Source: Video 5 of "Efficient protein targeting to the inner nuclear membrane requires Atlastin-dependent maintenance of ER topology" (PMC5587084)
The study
The authors ask what membrane proteins need to travel from the endoplasmic reticulum (ER) to the inner nuclear membrane in human cells. Part of the work tests Atlastins, ER membrane GTPases that fuse ER membranes, using cytoplasmic Atlastin fragments that lack the transmembrane segments.

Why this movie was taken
It belongs to a set of live U2OS cell movies comparing ER behaviour in cells expressing RFP alone, the cytoplasmic fragment cytATL2-RFP, or the same fragment with the R244Q substitution, which abolishes dimerization. This one is cytATL2(R244Q)-RFP. GFP-KDEL, a GFP targeted to the ER lumen, marks the ER; the frames are a single greyscale panel, presumably this GFP signal, with the RFP not shown. Spinning disk microscope, one image per second for 1 min, clock printed in seconds (0 to 60 s). Field 10 × 10 µm, no scale bar visible.

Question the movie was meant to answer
How does the ER network behave over one minute in a cell expressing this mutant fragment?

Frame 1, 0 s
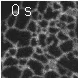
The peripheral ER of this U2OS cell is a single membrane-bound compartment, and GFP-KDEL fills its lumen, so the signal traces enclosed ER space while the dark gaps are cytosol and other organelles. In other work, reticulons and related proteins curve the membrane into tubules, motors and growing microtubule tips pull tubules out, and Atlastins on apposed membranes dimerize across the gap and use GTP to fuse them, making three-way junctions. Junction sliding and ring closure remove polygons, so the network depends on continual fusion. A cytoplasmic Atlastin fragment cannot anchor in the membrane but can pair with endogenous Atlastin and block it. R244Q abolishes dimerization, so this fragment should leave fusion largely intact, making the cell a control for the dimerizing version; the movie tests that.

At the start the network is well connected: tubules meet at many three-way junctions and enclose polygons from about half a micrometre to over 3 µm across. Broader patches toward the upper right and lower centre are probably small sheets or tubule clusters too dense to resolve. A few tubules end blindly inside polygons, including a blunt one near the centre and a short spur at the left; these could be growing, retracting or about to fuse, which one frame cannot decide.

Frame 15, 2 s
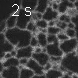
The ER is remodelling on a one-second scale while staying a connected network, so tubules keep sliding and bending with the mutant fragment present. The polygon above the lower-central patch widens as its bordering tubules and junctions shift, and the patch itself loosens into a mesh with visible gaps. That fits dense tubules or a perforated sheet better than a solid cisterna, though a change in focal depth could contribute. Near the upper centre, small polygons shrink or fill with GFP-KDEL, probably by junction sliding and ring closure.

The central blind tubule swings sideways but remains unattached, and the left spur persists, so neither has shown fusion. Near the top, a tubule that seemed to stop short of its neighbour now looks continuous with it. This is a candidate new junction, but a tubule moving into focus, or tethering without fusion, would look the same at this resolution.

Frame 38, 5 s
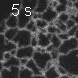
The ER now adds a connection. A thin tubule extends about 1.4 µm from the upper border of the large left polygon to its opposite wall, showing as a short stub at 3 s and spanning the gap from 4 s. It still divides the polygon at 5 s, so it is a stronger fusion candidate than the one near the top. Growth near 1 µm/s suggests motor-driven pulling along a microtubule, and endogenous Atlastin probably joins the tip to the far wall, as expected if R244Q cannot block it. Neither microtubules nor Atlastin are visible, and tethering could look similar.

The central blind tubule loses its free end differently: its neighbouring wall shifts until the tip sits at a junction, probably by junction sliding rather than a new fusion. Below it, the polygon contracts as fine tubules crowd its lower side. The lower-central patch refills by 3 s, then narrows, so its earlier loosening was transient.

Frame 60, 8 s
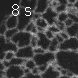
The ER is gaining and losing connections at about the same pace, so the network stays continuous. The tubule that crossed the left polygon remains attached at both ends through 8 s, and by then it is a bowed wall nearly as filled with GFP-KDEL as older tubules. This lasting attachment makes tethering less likely and strengthens the case for fusion, probably by endogenous Atlastin, although continuity of its lumen is not tested directly.

Between 7 and 8 s a tubule closes off the bottom of the polygon above the lower-central patch, and another divides the oval polygon right of centre. Either could be a new fusion or an existing wall that slid, which one-second sampling cannot separate.

In the opposite direction, two small polygons at the left become one by 6 s, probably by ring closure or loss of their shared tubule. The wall between the two large right-hand polygons straightens, as a tubule under tension would. The lower-central patch condenses at 6 s, then thins again, so its density is still fluctuating.

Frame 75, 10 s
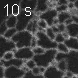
The ER is now mainly rearranging connections it already has. The tubule that had divided the oval polygon right of centre does not hold its place. By 9 s the central polygon extends across its former position, and by 10 s its nearest right-hand wall lies about 1 µm away. The tubule either slid along its neighbours or detached, so its earlier appearance is now weak evidence for a new fusion. Above it, the crowded ER opens into clearer polygons, and their shared wall pulls straight, probably as membrane tension shortens it.

At the lower-central patch, GFP-KDEL-filled ER spreads into the large right-hand polygon by 9 s, then resolves by 10 s into a faint loop around a gap. A small sheet opening a hole or a looping tubule could produce this, as could ER entering focus.

The tubule that crossed the left polygon remains attached at both ends, so fast remodelling nearby has not undone that connection. The left spur is now shorter, apparently retracting without fusing.

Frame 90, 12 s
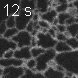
The ER is now relaxing its junctions, which changes network shape without needing new fusion. Right of centre, four tubules appear to converge on a single point at 11 s, and by 12 s that point has separated into two three-way junctions joined by a short wall. Membrane tension favours three-way meeting points, so this split is probably sliding of fused tubules. The polygon beside it widens as its far right junction moves about 0.6 µm, mostly by 11 s.

The faint loop beside the lower-central patch shrinks to a small gap along the patch edge, so that extension was short-lived; retraction or loss of focus could explain it. The patch itself persists as a dense, finely perforated area. To its left, two small polygons disappear as the larger one above expands into their place, by ring closure or loss of a shared wall.

No clear new fusion appears in this interval, but with the mutant fragment present the network remains connected and mobile.

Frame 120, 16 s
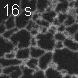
The ER is shrinking a polygon by moving junctions that already exist. Right of centre, the junction where a slanting tubule meets the upper wall of the large right-hand polygon slides about 1.3 µm toward the network centre from 12 to 15 s. The wall bows with it, and the triangular polygon shrinks to under half its width while the neighbour below expands. This is probably tension-driven sliding that could end in ring closure, but a gap remains at 16 s.

The short wall from the four-way split shortens in the same period, and by 16 s its two junctions have merged into one GFP-KDEL-rich node. The earlier note made that split look like settled relaxation; it was temporary.

Below centre, the small round polygon widens and its neighbour narrows as their shared wall shifts. At the left, a short blind spur projects from a wall by 16 s, either new outgrowth or a remnant of the moving wall. No clear new fusion appears, yet the network stays connected.

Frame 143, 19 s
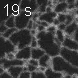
The ER is now extending a new tubule. From the junction at the lower right of the central polygon, a thin process has grown about 1.6 µm into the large right-hand polygon by 18 s, and by 19 s it reaches the field edge, at least 2.8 µm from its base. Growth this fast and straight suggests a motor pulling membrane along a microtubule, though neither is visible. GFP-KDEL in the process shows that lumen follows the membrane outward. Its far end lies outside the field, so fusion there cannot be judged.

The merged node from 16 s was also temporary: by 17 s its junctions have separated along a slanting wall, while the central polygon expands toward the new tubule's base.

At the lower-central patch, ER spreads up the adjoining thin wall into a more even wedge by 19 s, probably a small sheet. To its left, a faint internal spur gives way to a dividing wall at 17 s that is still present at 19 s, a candidate fusion, though ER moving into focus could mimic it.

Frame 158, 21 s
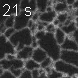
The ER is now opening its densest area into a mesh. At the lower-central patch, the even GFP-KDEL wedge becomes mottled at 20 s and by 21 s is a narrow lattice with visible gaps. A small sheet perforating into tubules would look like this, as would packed tubules spreading apart; the patch's repeated swings argue against a stable cisterna.

To its left, the polygon rounds and expands as its lower junction slides about half a micrometre, shortening the wall beneath, probably under membrane tension. At the right, a narrow slit between the oval polygon and the central one disappears by 20 s and the oval widens, so ring closure or loss of a shared wall has removed a loop.

The tubule extended by 19 s persists while its base slides about 0.5 µm, and the left polygon's spur remains blind. No clear new fusion appears.

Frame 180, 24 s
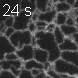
The ER is again reshaping by sliding junctions and bending tubules, with loops both lost and resolved. The upper wall of the large left polygon, nearly straight at 21 s, sags by 22 s and stays kinked at 24 s without breaking. A taut tubule should shorten toward a straight line, so this wall has probably gone slack as its right end shifts, or is being tugged sideways by an unseen attachment.

Below centre, a junction slides about 0.6 µm toward the dense patch, widening one polygon and squeezing the neighbour to a narrow gap. The patch has refilled by 22 s, so its opening into a mesh at 21 s was transient. At the upper right, a tiny polygon disappears by 22 s, consistent with ring closure, while crowded ER near the upper centre resolves into parallel tubules with slits between them.

Beneath the patch's left side, a wall encloses a small polygon at 24 s, a candidate fusion seen in only one frame. The left polygon's spur remains blind.

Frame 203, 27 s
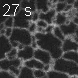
The ER is now converting a blind tubule into a small loop, the most plausible new connection since the tubule that crossed the left polygon. That polygon's spur curves toward the lower wall at 25 s, encloses a small gap by 26 s, and at 27 s arches along the wall with GFP-KDEL apparently continuous. Endogenous Atlastin could have fused it, although bending or tethering against the wall could look similar.

The polygon's upper wall loses its kink by 26 s and then straightens, so the earlier slack or tug was brief. Right of centre, the junction beneath the oval polygon slides about 0.6 µm outward, widening the central polygon. At the upper right, one small polygon shrinks to a tiny ring while its lower neighbour expands, consistent with ring closure in progress; above it, a thin dividing wall appears by 27 s, another candidate fusion. The small polygon beneath the dense patch remains enclosed but changes shape, modestly strengthening that earlier candidate.

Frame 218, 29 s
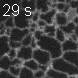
The ER is now building a connection across the left polygon, the strongest fusion candidate since the tubule that crossed there earlier. By 28 s a tubule about 1.5 µm long links the junction at the polygon's upper right to the arched spur, and at 29 s it still stands with the polygon's right wall intact behind it. A motor-drawn tubule fused by endogenous Atlastin could produce this within a second, but so could a pre-existing tubule peeling off that wall. The arch also persists, supporting a true attachment of the former spur.

Another wall now closes off the central polygon's upper edge, by fusion or sliding. At the upper right, the tiny ring is gone by 28 s, consistent with completed ring closure, and the ER above it becomes evenly filled with GFP-KDEL, like a small sheet. The lower-central patch meanwhile narrows almost to a thick tubule, so sheet-like and tubular ER seem to interconvert locally.

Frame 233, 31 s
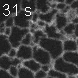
The ER is now undoing one recent connection while keeping another. In the left polygon, the arch made from the former spur is gone by 30 s. Only a short stub then projects from the foot of the diagonal tubule, and by 31 s the space above and below the arch is one open polygon. The arch probably detached and retracted, though it could also have collapsed onto the lower wall, so my reading of it as a lasting attachment was too strong. The diagonal tubule persists, with its foot meeting the lower wall by 31 s, which supports a stable junction there.

Right of centre, the oval polygon opens into its left-hand neighbour by 31 s as their shared wall gives way to a blunt, GFP-KDEL-rich end. The tubule beneath pulls nearly straight, consistent with wall detachment and relaxation under tension, although rapid sliding remains possible. The lower-central patch broadens again into a wedge, another reversal rather than lasting sheet growth.

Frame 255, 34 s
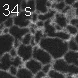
The ER is now clearing a sheet-like area and moving the walls around it. Above the right-hand side of the central polygon, a diffuse patch condenses by 32 s into a thick, GFP-KDEL-rich tubule bordering a new opening. A small sheet converting to tubules could do this, though ER moving in depth might contribute. The opening remains joined to the polygon on its left at 34 s, supporting the earlier loss of their shared wall. The central polygon then widens as its right-hand junctions slide about 0.6 µm outward, squeezing its neighbour, probably under membrane tension.

At the left, the outermost polygon expands about half a micrometre, mostly after 33 s, pinching the lower part of the divided polygon to a narrow gap. The diagonal tubule bends but still reaches the lower wall, so its junction survives this deformation, strengthening the case for a real connection. No clear new fusion appears.

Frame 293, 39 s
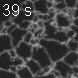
The ER is now dissolving sheet-like areas into mesh while adding walls. At the upper right, the evenly filled area thins into a mottled lattice by 39 s, and the dense ER near the upper centre opens into small rings. Perforating sheets or packed tubules spreading apart could explain both; focus may contribute.

Two new walls appear. At the lower right, the tubule that grew out at 17–19 s now serves as a wall, and at 36 s a short tubule hangs from its bend and cuts the long polygon beneath in two, though it is hard to follow after 37 s. In the large left polygon, a straight tubule about 1 µm long cuts off the upper corner, faint at 38 s and clear at 39 s. Both are candidate fusions, probably by endogenous Atlastin, though a tubule peeling off a nearby wall could look similar. Just above the second, another tubule lengthens from a short stub to about 1.2 µm but stays blind.

The pinch at the left polygon's base reverses by 38 s as the outermost polygon recedes. The diagonal tubule remains attached while its foot slides up the lower wall, further supporting that junction. The lower-central patch extends into a curved, thick band at 39 s.

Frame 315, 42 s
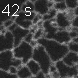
The ER is now giving up recently formed structures and settling its walls. In the left polygon, the tubule that cut off the upper corner blurs at 40 s and is reduced to a faint remnant by 42 s, so that candidate fusion did not last. The polygon's upper wall, kinked near that tubule at 39 s, straightens as it goes, consistent with release of a sideways pull.

Lower down, the straight wall that continues below the diagonal tubule gives way by 41 s. The central-left polygon spreads across the narrow loop behind it, and a stepped wall borders it at 42 s. The wall either detached or collapsed onto its neighbour. The diagonal tubule keeps its own three-way junction, which has slid higher. The single wall running from there down to a GFP-KDEL-rich node dims at its lower end at 40 s but stays continuous.

The thick band at the lower-central patch disperses by 40 s, leaving open mesh, while the upper-right lattice fills evenly again, probably as a small sheet. Sheet-like ER is therefore lost and gained in different places, with no clear lasting fusion.

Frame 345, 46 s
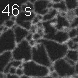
The ER is now growing a tubule across a polygon while existing junctions slide around it. In the right-hand polygon below the large one, a blind tubule lengthens from the far side: a stub at 42–43 s, about 1.1 µm long at 44 s, and by 46 s it meets the opposite wall, some 1.7 µm from its base. A free end that advances at about 0.3 µm/s until it joins is the best candidate fusion of this interval, probably by endogenous Atlastin, although tethering could look the same. It grows more slowly than the tubule of 17–19 s.

Beneath the central-left polygon, a small polygon roughly doubles in width as its right-hand wall swings about 1 µm to the dense patch; its left wall slides the other way, squeezing the round polygon beside it. Membrane tension probably drives this, with no new fusion needed. At the lower end of the wall continuing from the diagonal tubule, the crowded node separates into two junctions about 1 µm apart, again by sliding.

A curved tubule nearly 2 µm long, clear by 45 s, now crosses the lower-left polygon, another candidate unless it slid or came into focus. The wall left of the large right-hand polygon straightens and thins at its upper end by 46 s, so it may be detaching. Right of upper centre, a tiny loop fills with GFP-KDEL, consistent with ring closure.

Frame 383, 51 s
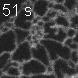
The ER is now giving up a long-lived connection while it reworks its blind ends. At the lower right, two tubules run side by side until 50 s: the wall that traces back to the tubule of 17–19 s, and the tubule that reached across by 46 s. By 51 s the older one has lost most of its length, its near end shifting nearly 1 µm in a second to leave a small loop. Detachment and retraction could do this, as could a junction running along the neighbouring tubule toward ring closure. A connection that held for about 30 s was therefore lasting but not permanent.

Right of centre, the compact GFP-KDEL-rich end left when a shared wall gave way spreads by 49 s into a branched tubule. By 51 s it joins the ER to its right, but its left tip and downward branch remain free. At the upper left, the end of a slanting wall slides about 0.7 µm down its neighbour, mostly after 47 s, while the tubule projecting into the polygon above bends and shortens, still unattached.

The wall left of the large right-hand polygon bows and meets the ER above by 51 s; the earlier hint of detachment was probably wrong. At the lower left, two small polygons become one by 49 s, consistent with ring closure. The central mesh fills into finely mottled ER, perhaps packed tubules or a perforated sheet.

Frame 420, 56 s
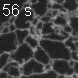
The ER is now opening its crowded centre into resolvable tubules while it closes off space elsewhere. The central mesh, finely mottled at 51 s, gains wider gaps along its upper half by 54 s, while dense GFP-KDEL remains in a band along its lower edge. Beneath it, a gap under half a micrometre wide grows mainly from 53 s into a polygon about 1.3 µm long, hung from the GFP-KDEL-rich node below. Perforations widening in a sheet, or packed tubules spreading as junctions slide, could both explain this without new fusion.

At the lower right, the peaked upper wall rounds, then flattens by 56 s, probably under tension. The polygon beneath becomes enclosed, a candidate fusion, though sliding or ER entering focus could also close it.

Right of centre, the branched tubule spreads into a small mottled patch, and a spur from the central mesh lengthens beneath it without clearly joining. The upper-left blind tubule hooks but stays free, so encounters remain selective or simply infrequent.

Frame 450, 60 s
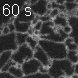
The ER is still probing for contacts as the movie ends. The upper-left blind tubule unhooks and by 59 s reaches the opposite wall, nearly 2 µm away, but at 60 s its tip stops about 0.6 µm short. It probably touched or tethered without fusing, or fused only briefly; part of it leaving focus could also explain the gap. At the lower right, a new blind stub grows from the polygon's lower wall after 57 s to about 0.9 µm at 60 s.

The right wall of the large right-hand polygon slides about 0.5 µm inward, and by 60 s the small polygon above it has rounded into a ring, probably as tension pulls its corners smooth. The polygon hung beneath the central mesh narrows again, so its opening was temporary, while the mesh keeps small loops above a GFP-KDEL-dense node.

Over the minute, this cell's ER stayed a connected, mobile network with repeated candidate fusions, many of them brief but some lasting tens of seconds. That is consistent with R244Q sparing endogenous Atlastin, but Atlastin is not visible here, so the inference rests on comparison with the RFP-only and dimerizing-fragment cells.

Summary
The peripheral ER of this U2OS cell is one connected network, and GFP-KDEL in its lumen outlines tubules, three-way junctions and dense patches. In other work, motors extend tubules, Atlastins fuse them, and membrane tension slides junctions and closes polygons (PMC11494354). Over this minute the network stayed connected but kept changing shape. A tubule crossed the large left polygon at 3–4 s and can be followed as a wall for about 30 s. Another, absent at 17 s and at the field edge by 19 s, became a wall that lasted to 50 s. A third, seen at 28 s, kept its attachment through 46 s while its foot slid, and a fourth grew blind at 42–45 s and met the opposite wall by 46 s. Junction sliding did most of the remodelling, as at 12–16 s and 42–46 s, and several small polygons vanished, probably by ring closure. Other connections were brief: the arch at 27 s was gone by 30 s, and the corner tubule at 39 s was a remnant by 42 s. Dense patches repeatedly loosened and refilled.

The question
With cytATL2(R244Q) expressed, the ER stays a mobile, well-connected network for the full minute; the frames at 0, 12, 27, 39 and 60 s show this clearly. The companion movies put that in context. After 10 s, about 55% of the network's centrelines still overlap their former positions here and 57% in the RFP-only cell, but 82% in the cell with dimerizing cytATL2 and 73% after GTPγS, where the ER is sparse and nearly still. The mutant cell thus behaves like the control. This fits earlier work in U2OS cells, where a non-dimerizing cytoplasmic fragment of Atlastin-1 left the ER normal and the wild-type fragment gave long, unbranched tubules (PMC5021524). The movie only partly addresses fusion itself: tethering, sliding or focus changes can mimic it, endogenous Atlastin and the RFP are unseen, and each condition is one field of one cell.

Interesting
Blind tubules can approach ER without joining it stably. The upper-left tubule, blind from 39 s, reached the opposite wall by 59 s, yet its tip stood clear at 60 s. Docking may often fail: purified yeast Sey1p, an Atlastin relative, tethers membranes far more often than it fuses them (PMC5562884). Moderately sure of the behaviour, unsure of the cause; imaging tagged endogenous Atlastin in thin volumes with photoactivated lumenal GFP would separate contact from fusion.

Dense ER switches between even and mottled within seconds, as in the lower-central patch at 19–22 s and the upper-right area at 39–42 s. These may be perforated sheets or tight tubule clusters. The fluctuation is fairly certain, the structure is not; fast super-resolution imaging in depth would test it.

Polygon walls kink and then straighten, at 22–26 s and 39–42 s. Transient pulling by motors or attached organelles could explain this, with low confidence. Imaging microtubules and endosomes alongside the ER, then acutely depolymerizing microtubules, would test it.

